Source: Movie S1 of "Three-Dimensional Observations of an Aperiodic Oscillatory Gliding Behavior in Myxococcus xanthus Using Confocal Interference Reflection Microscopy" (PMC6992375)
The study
The authors use label-free interference reflection microscopy (IRM) to film live rod-shaped M. xanthus bacteria on a glass coverslip in liquid DCYE medium, and compare wild type with motility mutants.

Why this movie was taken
It is the wild-type (DK1622) time series. There is no fluorescent label. Light reflected at the glass-medium and medium-cell interfaces interferes, so brightness along a cell depends on the gap between its underside and the glass. Reflected 488 nm light is shown in cyan and 635 nm in magenta, recorded simultaneously. In theory contact appears dark, and the first bright fringe lies about 92 nm (cyan) or 119 nm (magenta) above the glass. Images are background-corrected with a local moving average. Single panel, 200 frames; the printed clock runs from 00:00 to 10:46 (read as min:s), so about 3.2 s per frame if evenly spaced. Scale bar 20 µm.

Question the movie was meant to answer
How is the underside of wild-type cells positioned relative to the glass while they glide, and does this stay the same or change over time?

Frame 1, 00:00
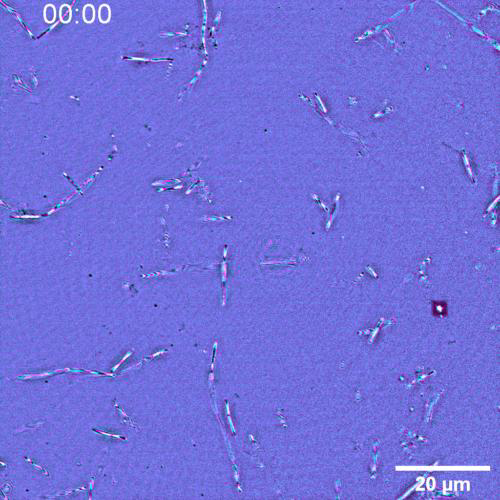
Myxococcus xanthus is a flexible, flagellum-less rod that glides along its long axis. From other work, its adventurous motility depends on Agl-Glt complexes that span the envelope, assemble near the leading pole and are driven rearward by proton motive force. Where they couple to the substrate, they stay fixed as focal adhesions while the cell moves forward past them. Type IV pili at the leading pole power social motility, and the polarity switch MglA/MglB, controlled by Frz, lets cells reverse. Traction requires some coupling across the gap beneath the cell, and this experiment asks how wide that gap is, how it varies along the body and whether it is steady.

At the start, wild-type cells lie sparsely as single rods, crossing pairs and long end-to-end files or trails. Their undersides are not uniformly apposed to the glass: several rods carry a long, even bright stretch, suggesting a nearly constant gap there, while others alternate between dark and bright bands, with the two wavelengths only partly in step, as expected if height changes along the body. Closely spaced bands in fainter cells probably mark steeply tilted or lifted portions. Fringe order repeats with height, so absolute distances remain ambiguous, and one frame cannot show which cells are gliding.

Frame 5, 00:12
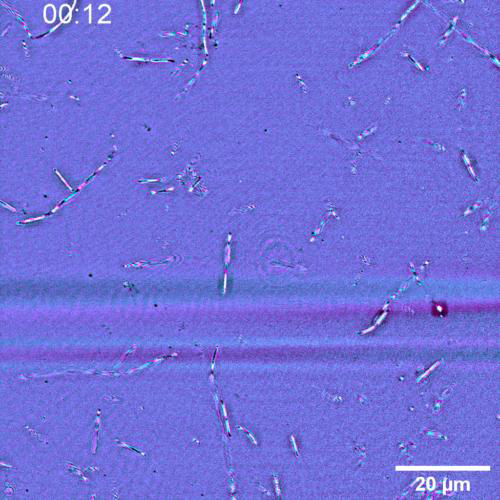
The gap beneath many wild-type cells changes within seconds, faster than gliding alone would explain. Known A-motility speeds of a few micrometres per minute would carry a cell less than about 1 µm in this interval. Yet the long file near the upper edge swings its free end by roughly 5 µm, and other rods enter or fade from the near-glass zone. These cells are probably held at one end or only loosely, pivoting and tilting under thermal motion or flow. The swing also argues against that file being a deposited trail, as I had allowed.

The rod beside the curved left-hand file shifts sideways, and its alternating bands give way to one even stretch, so its underside has levelled. The long upright cell near the centre shifts about 2 µm, mostly lengthwise, while its bands rearrange; gliding may contribute but is not proven. In contrast, the upper-left horizontal rod keeps its place and nearly the same pattern, suggesting stable adhesion. The transverse background bands make brightness changes there unreliable as height readings.

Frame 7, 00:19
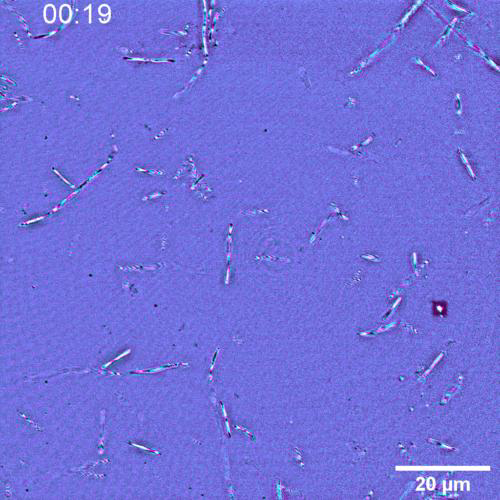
Loosely held wild-type cells keep turning about anchored points, and their gap to the glass opens and closes within seconds. In the overlapping pair toward the lower right, the lower cell keeps one pole in place while its other end swings aside and separates from its neighbour, so adhesion is probably concentrated near that pole. The short oblique rod beside the lower-left file trades a faint banded underside for one even bright stretch, which suggests it has levelled. The small rod near the lower edge does the reverse, breaking into fine bands as it tilts or lifts away.

The long upright central cell advances about 2 µm along its axis, both ends moving the same way while bands persist. This strengthens the case for directed movement, but some 16 µm/min is fast for A-motility, so pilus pulling or drag may contribute. The upper-left horizontal rod and curved left file barely move, so movement is cell-specific, not stage drift.

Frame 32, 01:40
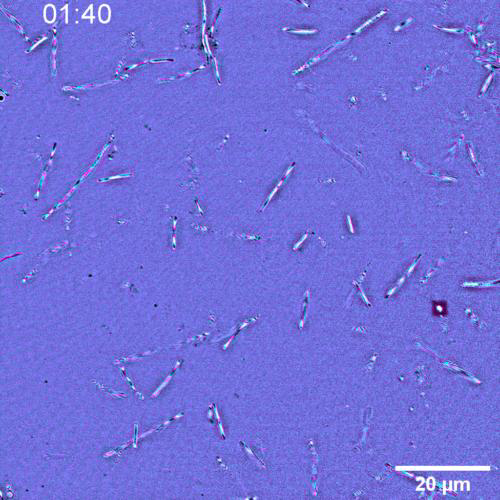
Some wild-type cells make sustained, directed runs, while others stay put, and the gap beneath both kinds keeps changing. The long central cell travels about 18 µm, mostly along its axis, and gradually turns oblique. Its underside alternates between an even bright stretch and several bands, so it probably rocks or undulates relative to the glass as it goes. A long rod that appeared toward the lower right slides lengthwise on a different heading, and its rear half has faded, which suggests that the rear lifted. The differing headings argue against a uniform flow, but speeds near 13-15 µm/min still exceed typical A-motility, leaving pili or local drag possible.

The upright rod near the lower edge holds its position as neighbours come and go, yet its bands rearrange, so height can vary without travel. My stable-adhesion reading was too strong: the upper-left horizontal rod now bows and changes its bands, and the curved left file has straightened and shifted.

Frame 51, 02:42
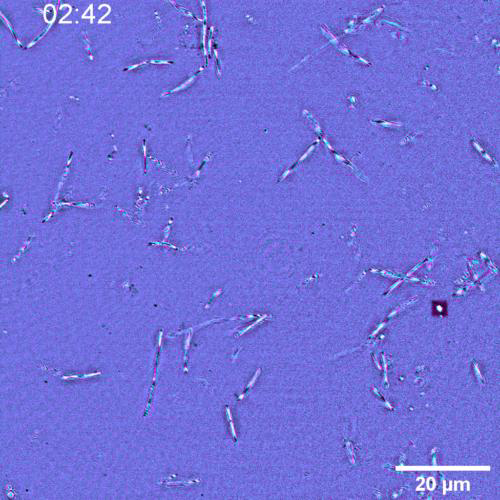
Directed travel continues in individual wild-type cells, but speed and heading belong to each cell. The rod below the centre moves about 19 µm, mostly lengthwise, at a fairly steady 18 µm/min, turning from upright to oblique as its dark and bright bands rearrange. The long central cell heads nearly the opposite way at only about 7 µm/min, roughly half its earlier pace, until its front meets another cell at about 02:26. These opposing runs, beside anchored cells, argue further against a shared current. The faster speed still seems high for Agl-Glt motors alone; pili may be pulling, though none are visible.

The cell it meets keeps its place but bobs: its faint outline gains strong contrast by 02:06, pales again at 02:13-02:19 and regains bands as the front arrives, so its upper part probably settles, lifts and settles again. The file beside the crossing pair also brightens and fades repeatedly, its rear ending faint, as if it lifts off and returns. The upright rod near the lower edge and the upper-left horizontal rod nearly keep their places while their bands change, so anchoring does not fix the gap.

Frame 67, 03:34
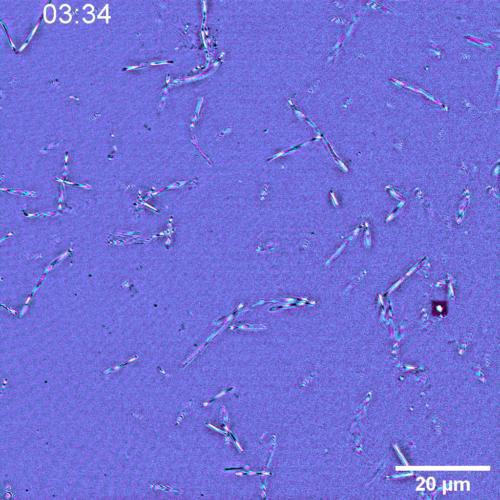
Wild-type cells continue to exchange between anchored and loosely held states. The oblique member of the right-hand crossing pair keeps its place while its partner leaves within about 10 s, so crossing did not bind them firmly. Its bands later give way to a long even stretch, as if its underside levelled without travel. In the central Y, the junction hardly moves while the free ends swing up to about 5 µm, suggesting a local anchor there. The lower right arm changes from a faint outline to strong contrast, probably settling nearer the glass.

The long upright rod left of the lower centre first advances about 4 µm lengthwise in 10 s, then turns oblique. Its front sweeps sideways roughly twice as far as its rear moves. Gliding motors push along the cell axis, so drag or uneven tethering probably contributes; I was too quick to treat such fast displacements as directed runs. The upper-left horizontal rod stays put but straightens, so adhesion still permits flexing.

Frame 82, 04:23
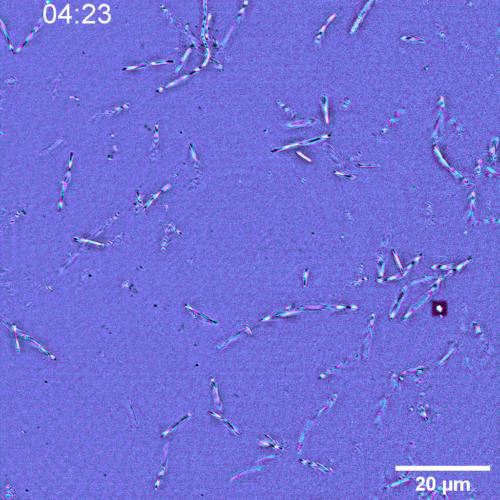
Wild-type cells now show sustained travel as files, while contacts between neighbours break and re-form within seconds. The long file at the centre advances lengthwise by about 9 µm, front and rear together, at a fairly steady 11 µm/min. Two overlapping cells at its front give way to one long, banded stretch. A short rod beside it backs away about 10 µm in nearly the opposite direction, which argues against a common current, although the file's pace still exceeds usual A-motility and pili or drag may help.

The central Y comes apart: its long member splits and fades into fine bands, while the left arm stays within about 2 µm, fades midway and regains strong contrast. That arm probably lifted and resettled, so the anchor I placed at the junction more likely belonged to this cell. The upright rod at left likewise stays as both crossing partners depart, with its bands rearranged. Near the bright reference spot, a bent file straightens, breaks up, and is replaced by crossing rods.

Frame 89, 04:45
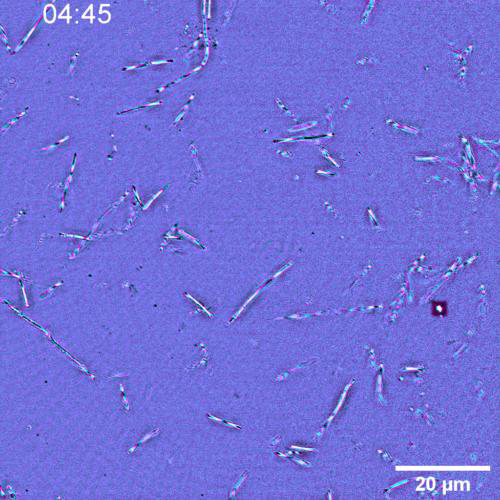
Wild-type files keep travelling lengthwise while the gap beneath them opens or closes, so travel does not seem to require a fixed height. The long central file advances about 5 µm. Its even stretch fades almost completely near 04:42 and returns as faint, fine bands, so it probably lifted and tilted. The lower-left file does the opposite: it advances about 9 µm and changes from bands to a long, nearly even underside, as if levelling. Near 25 µm/min, it still outruns typical Agl-Glt gliding; pili or drag may contribute.

The long oblique pair behind the central file, perhaps including its former trailing cell, gains strong contrast as it settles nearer the glass. A short rod leaves the cluster near the bright reference spot, blurs into fine bands and, if it is the same cell, regains contrast about 11 µm away.

The upper-left horizontal rod barely changes place or pattern, so stable attachment can hold the gap steady for at least tens of seconds.

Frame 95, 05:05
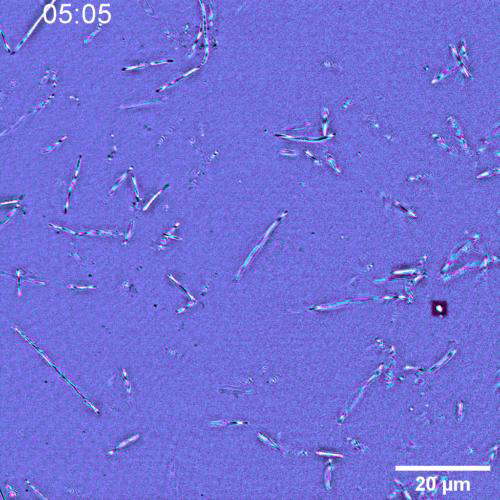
Several wild-type files are moving partly sideways, which Agl-Glt motors pushing along the cell axis cannot explain alone. The long oblique pair shifts about 10 µm, with similar lengthwise and lateral components, and turns more upright. Its underside fades for roughly 10 s before regaining contrast, so it probably lifted as it moved. The lower-left file shifts about as far sideways as lengthwise, which weakens my reading of purely lengthwise travel there. The two files move in nearly opposite directions at the same time, so a shared current is an unlikely cause; pili pulling at an angle on poorly coupled cells, or purely local drag, fits better, although neither is visible. The central file moves mainly along its axis, about 6 µm, while gaining an even underside, fading and strengthening again, as if bobbing near the glass.

Attached cells show that the gap can vary without travel. The rod below the upper-left horizontal rod keeps its place but loses most contrast within the last 3 s. Near the upper centre, a horizontal rod bows between nearly fixed poles, suggesting end attachments with a flexible middle. The upper-left horizontal rod holds its position.

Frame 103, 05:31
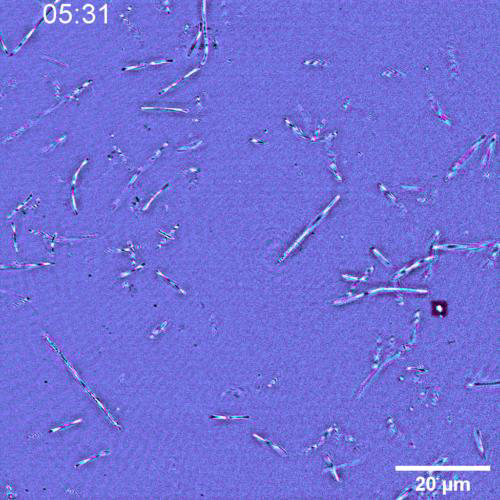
Wild-type files keep coupling forward travel to bobbing near the glass. The long oblique file left of the reference spot, the pair seen at 04:45, shifts about 10 µm, only somewhat more along its axis than across it. It fades and breaks up around 05:14, then recovers strong contrast along most of its length, so it probably lifted and resettled. That sideways component again suggests a weakly coupled file pulled or dragged off its axis. The lower-left file moves about 6 µm, mostly lengthwise.

The rod below the steady upper-left horizontal rod stays in place as a pale, even outline until about 05:18. It then moves about 4 µm as its contrast returns, ending with a bright, even underside, so its travel accompanies resettling rather than lifting. The bowed rod near the upper centre keeps one pole in place while the other swings about 4 µm and its even stretch breaks into bands. One pole therefore seems better anchored, correcting my reading of two fixed ends.

Just above the bright reference spot, an oblique rod meets the end of a horizontal file, and their contact lasts about 10 s, possibly held by cell-cell adhesion. The horizontal file below it, the central file of the earlier frames, gains an even stretch, as if levelling.

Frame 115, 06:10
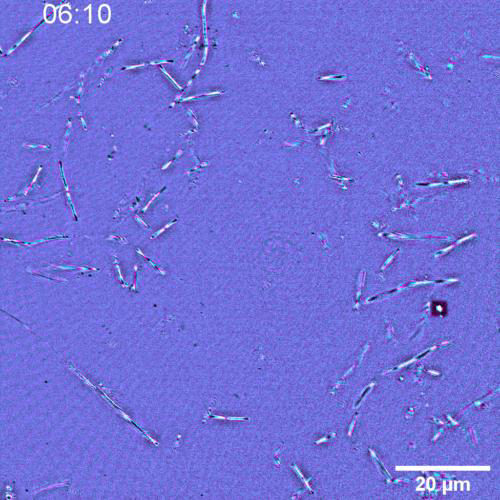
Wild-type cells separate here into weakly held ones that leave the near-glass zone and coupled ones that keep travelling. The long oblique file, which had bobbed repeatedly, slips back about 3 µm after 05:31, then loses contrast from its front: by 05:44 the front half is faint, by 05:47 only the rear end remains, and by 05:53 only fine bands mark that pole. It probably tipped up about its rear pole and then detached. In other work, wild-type cells in viscous medium stand up on polystyrene, tethered by pilus tips [PMC4731782]; what holds or releases this file is unseen.

Behind the lower-left file, which advances about 8 µm, a thread much thinner than a cell now joins its rear to the edge of the field. It appears as a neighbouring cell at its rear draws away after 05:24, and by 05:57 it spans at least 17 µm, part of it motionless on the glass. It is probably an outer-membrane tube or slime strand; gliding cells elsewhere leave both [PMC3721248].

Near the bright reference spot, two neighbouring files slide mainly lengthwise in opposite directions, the upper about 12 µm and the lower about 6-7 µm, which argues against a shared current. The lower trades its even stretch for alternating bands. The rod below the upper-left horizontal rod advances about 8 µm along its axis, while the horizontal rod stays put.

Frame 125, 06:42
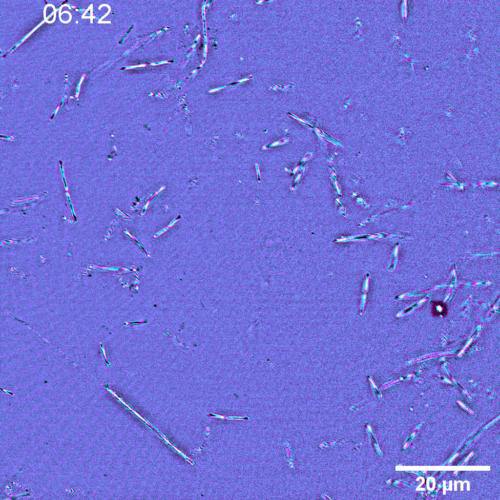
Wild-type files keep advancing even while their undersides leave the near-glass zone, so at those moments the travel probably doesn't depend on continuous close coupling. The lower-left file moves about 8 µm, mostly lengthwise. It fades around 06:19-06:26, recovers, nearly vanishes at 06:36 and six seconds later shows a long, even underside further along the same path. The thread in its wake lengthens to at least 22 µm by 06:23, while the part nearest the field edge stays fixed, so the strand is being drawn or laid out by the moving file. The file beside the bright reference spot likewise breaks into faint bands near 06:32, then reappears about 7 µm further along. Agl-Glt adhesions should slip when contact is lost, so pili or drag may carry these files through their lifts.

The file above it slides about 9 µm the opposite way at a steady 17 µm/min or so, again arguing against one shared current.

Firmly held cells behave differently. The long upright rod at left keeps both its place and its bands, a steady gap. The upper-left horizontal rod stays put as the oblique rod touching it leaves. The short upright rod left of the reference spot gains even contrast, probably levelling near the glass, and shifts by only about 2 µm.

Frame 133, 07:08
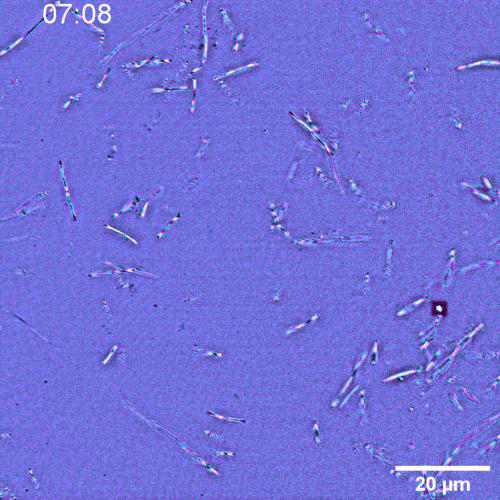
Attachment of wild-type cells is showing itself as reversible. The short upright rod left of the bright reference spot first breaks into bands, then turns oblique, and within the last 3 s shrinks to fine bands near its upper pole. It probably peeled off and tipped up about that pole, so I was wrong to group it with firmly held cells. The rod above it fades without leaving its place. Near the upper centre, an oblique rod keeps its upper pole fixed while the rest swings more upright, consistent with an adhesion near one pole.

Travel continues through changing gaps. The horizontal file above the reference spot advances about 8 µm, mostly lengthwise, as its underside becomes banded and faint. The lower-left file moves 5-6 µm, fading, recovering and fading again. The thread behind it stays on the same line, but the stretch nearest the file fades after about 06:45, so the link has probably lifted or broken.

Close coupling can also persist: the long upright left rod keeps its bands, and the oblique rod touching the reference spot stays put. The upper-left horizontal rod loses its even stretch from about 06:52 as its left half breaks into fine bands, while its right pole does not move; it probably tips up about that pole while neighbours pass over it.

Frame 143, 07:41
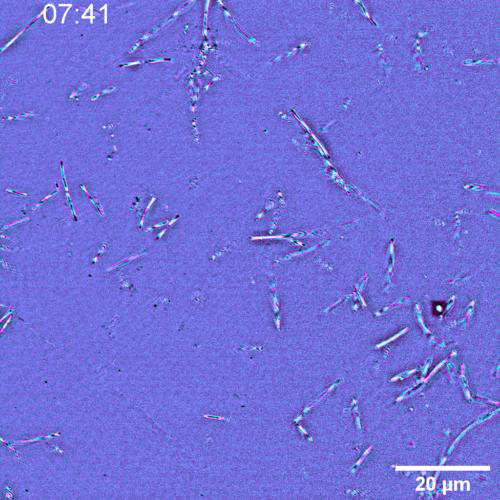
Wild-type cells continue to couple to the glass reversibly, and even firmly seated ones can let go within seconds. The oblique rod touching the bright reference spot gains an even underside by 07:24, then breaks into faint bands and shifts about 4 µm, so my example of persistent close coupling lasted only briefly. Just below it, a faint, banded rod stays nearly in place until 07:34, then gains strong, even contrast by 07:41, probably settling flat. The dark-banded rod left of the lower centre does the opposite: one half disappears, as if it tipped up about its other pole. The lower-left file is lost from the near-glass zone, while remnants of its thread stay behind on the glass.

Beside the upper-edge file, an oblique rod moves about 11-12 µm along its axis, faster after 07:24 as its even underside breaks into bands, with a brief even stretch again at 07:37. That pace favours pili or drag over Agl-Glt traction. The long oblique file below the reference spot slides about 8 µm lengthwise while keeping strong contrast, more consistent with travel near the glass.

The long upright left rod keeps both its place and its bands. So does the oblique rod near the upper centre, whose upper pole stays fixed and whose even stretch persists while other rods settle in line below it. The upper-left horizontal rod has levelled again by 07:18, near its old place.

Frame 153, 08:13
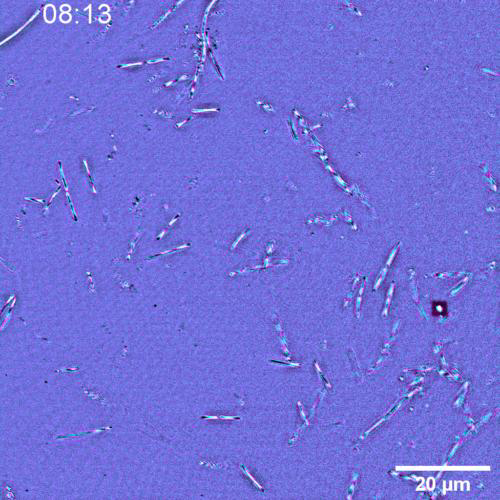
Wild-type cells keep travelling lengthwise while the gap beneath them is renewed or lost. The long oblique file below the reference spot slides another 10 µm along its axis, retaining a long even stretch with bands near its rear, the best sustained near-glass run so far. Near 19 µm/min, it still exceeds usual Agl-Glt gliding. The upright rod below the centre advances about 7 µm fairly steadily, while its rear stretch becomes pale, then breaks into faint bands, so a lifted rear need not stop travel.

Settling can be brief or last longer. The rod that had settled flat at 07:41 breaks into faint bands one frame later, at 07:44, so its even contact lasted only a few seconds. In contrast, the horizontal rod near the lower edge gains two even stretches by about 07:50 and stays put. The tall rod left of the reference spot swings its lower end about 3 µm near 08:00 and levels; an adhesion near its upper pole is likely.

The long oblique file near the upper centre keeps its place but loses its even stretch around 08:00, so its gap has become uneven. The long upright left rod remains steady.

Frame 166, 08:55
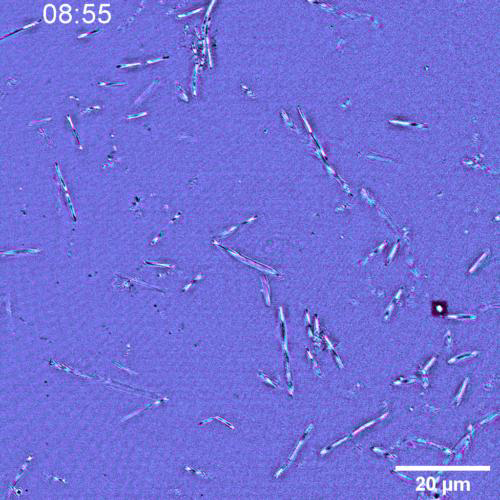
Wild-type cells can resettle onto the glass without interrupting their travel. The upright file below the centre advances its lower end about 8 µm at roughly 11 µm/min. Its pale, banded underside regains strong contrast, first near the leading end and then along most of its length by 08:42. Travel stays nearly continuous, so whatever drives it tolerates a changing gap. The long oblique file below the reference spot slides another 9 µm or so, slower than before at about 13 µm/min. It keeps strong contrast, although its even stretches rearrange and its heading flattens.

Height also changes without travel: the oblique file near the upper centre holds its place but regains a long even stretch by 08:26, probably levelling. The horizontal rod near the lower edge folds in the last several seconds, its poles swinging about 2 µm while its middle barely moves. Its two even stretches may be end-to-end or dividing cells hinged there, which would suggest attachment near the joint.

The long upright left rod and the upper-left horizontal rod stay put, with similar patterns.

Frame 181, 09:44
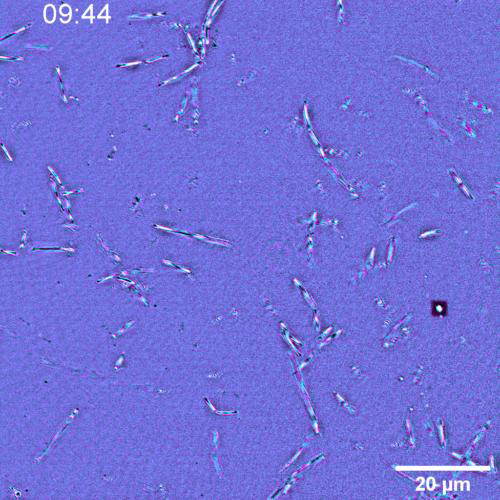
Wild-type cells keep travelling whether the gap beneath them stays even or breaks up. The long oblique cell at the centre moves about 13 µm, mostly along its axis, keeping strong contrast near the glass. The oblique file below the reference spot also continues, sliding about 15 µm toward the lower edge with strong contrast and overlapping another file as it leaves. The upright file below the centre advances about 10 µm in nearly the opposite direction to the central cell. Its long even stretch breaks into fine bands by 09:28 as neighbours join its upper end, without halting it. Tilting or cell overlap could explain that change.

The long faint file at lower left regains strong contrast around 09:11-09:18, then nearly vanishes by 09:44 with little net displacement, so it probably settled and lifted again. The folded rod near the lower edge straightens, then bends the opposite way. Its poles swing about 3-5 µm around a nearly fixed middle, supporting a flexible attached joint.

The long upright left rod breaks into bands after 09:28 as other rods overlap it, so its steady gap was long-lived, not permanent. The upper-left horizontal rod remains steady.

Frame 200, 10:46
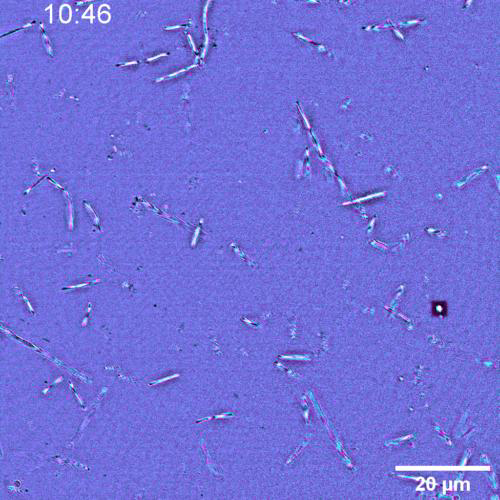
Wild-type cells end the sequence still trading close coupling for lift-off, so the gap is neither uniform nor constant. The long file left of centre runs about 6 µm lengthwise by 10:03, then stalls with its front near a small immobile cluster. It fades and breaks into fine bands there, so height can keep changing after travel stops. The upright file below the centre advances its lower end about 10 µm, mostly before 10:16, and its underside becomes pale but more even. The faint lower-left file regains contrast by 10:03, then slides toward the left edge, probably resettling.

A rod crossing the tail of the upper-central oblique file goes from banded to evenly bright by 10:36, as if levelling. The folded rod near the lower edge loses one half around 10:16 while the other stays, then recovers it nearly straight, so attachment probably lies along the retained half rather than at the hinge, as I had proposed. The upper-left horizontal rod stays put as two bright segments with a gap, possibly a dividing cell or an end-to-end pair.

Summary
*Myxococcus xanthus* needs some coupling across the gap beneath it to gain traction. In other work, Agl-Glt adhesions push along the cell axis and pili at the leading pole pull. Neither is visible here. In this movie, wild-type cells exchanged repeatedly between seated, partly lifted and travelling states.

From 00:00 undersides were mixed, some even and others banded. By 00:12-00:19 loosely held cells were pivoting about one end. Sustained lengthwise runs were clear from 01:40. The long oblique file near the centre bobbed while it moved, then after 05:31 faded from front to rear, as if tipping up on its rear pole, and left the near-glass zone. The lower-left file drew out a thin thread behind it from about 05:31, nearly vanished at 06:36 and showed an even underside six seconds later, further along its path. From 07:08 to 09:44 the oblique file below the reference spot slid about 40 µm while mostly keeping strong contrast. Neighbours moving in opposite directions, lengthwise and sideways, argue against one shared current. The upper-left horizontal rod stayed within about 1-2 µm of its place throughout, although its bands changed and its left half lifted briefly at 06:52-07:18.

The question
The movie answers partly. It shows clearly that the gap is neither uniform along a cell nor constant in time. Even and banded undersides coexist at 00:00 and 10:46, and sometimes along one body. Moving cells show both a changing gap (05:14-05:31, 06:36-06:42, 08:13-08:55) and sustained near-glass contrast (07:08-09:44). Stationary cells also change height, so variation does not require travel.

It does not give absolute heights, because fringes repeat and background correction alters brightness. Nor does it prove which cells were gliding by Agl-Glt motors, since many displacements were faster or more lateral than expected. The study's companion movies help. Cells without AglQ, part of the Agl motor, still crowd the near-glass zone, change their bands about as fast as wild type, and at least one slid lengthwise about 12 µm at 15 µm/min. Cells without the pilin PilA are almost absent near the glass, seen only as brief faint outlines, and the double mutant is similarly sparse. Pili therefore seem necessary for most cells to stay near this glass, while Agl motor activity is not required for fast travel or a changing gap. This rests on one movie per strain, with different cell densities.

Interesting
1. Many files and rods ran at about 10-19 µm/min, some during lift-off, above usual A-motility. Pili are the likeliest cause, because cells lacking AglQ reach similar speeds; in other work, wild-type cells in viscous liquid on polystyrene move by pili alone and can stand up on pilus tips [PMC4731782]. I am moderately sure. A *pilT* mutant, which keeps its pili but cannot retract them normally, would separate pulling from simple anchoring, and tracer beads would measure any flow.

2. The lower-left file trailed a thread at least 22 µm long, much thinner than a cell and partly fixed to the glass, which outlasted the file's own disappearance. It could be an outer-membrane tube or a slime strand, both known from gliding cells [PMC3721248]. That a thread was present is secure; its nature is not. A membrane dye with labelled concanavalin A would tell them apart.

3. Moving units reached roughly 19-25 µm, longer than a typical cell. They could be end-to-end chains or filamentous cells. I am moderately sure that some are chains, because files broke up or bent sharply. A membrane dye would show the cell boundaries, and labelled MglA whether polarity is aligned.

4. The upright file near the upper edge stayed pinned while its lower segment was seated at 02:42 and 05:31, replaced by fine bands at 07:41, and seated near the same place at 10:46. The joint may hold a flexible segment that lifts and returns, although replacement by another cell is possible. My confidence is low to moderate. Sparse cell labelling combined with fluorescent AglZ or pili would test cell identity and adhesion position.

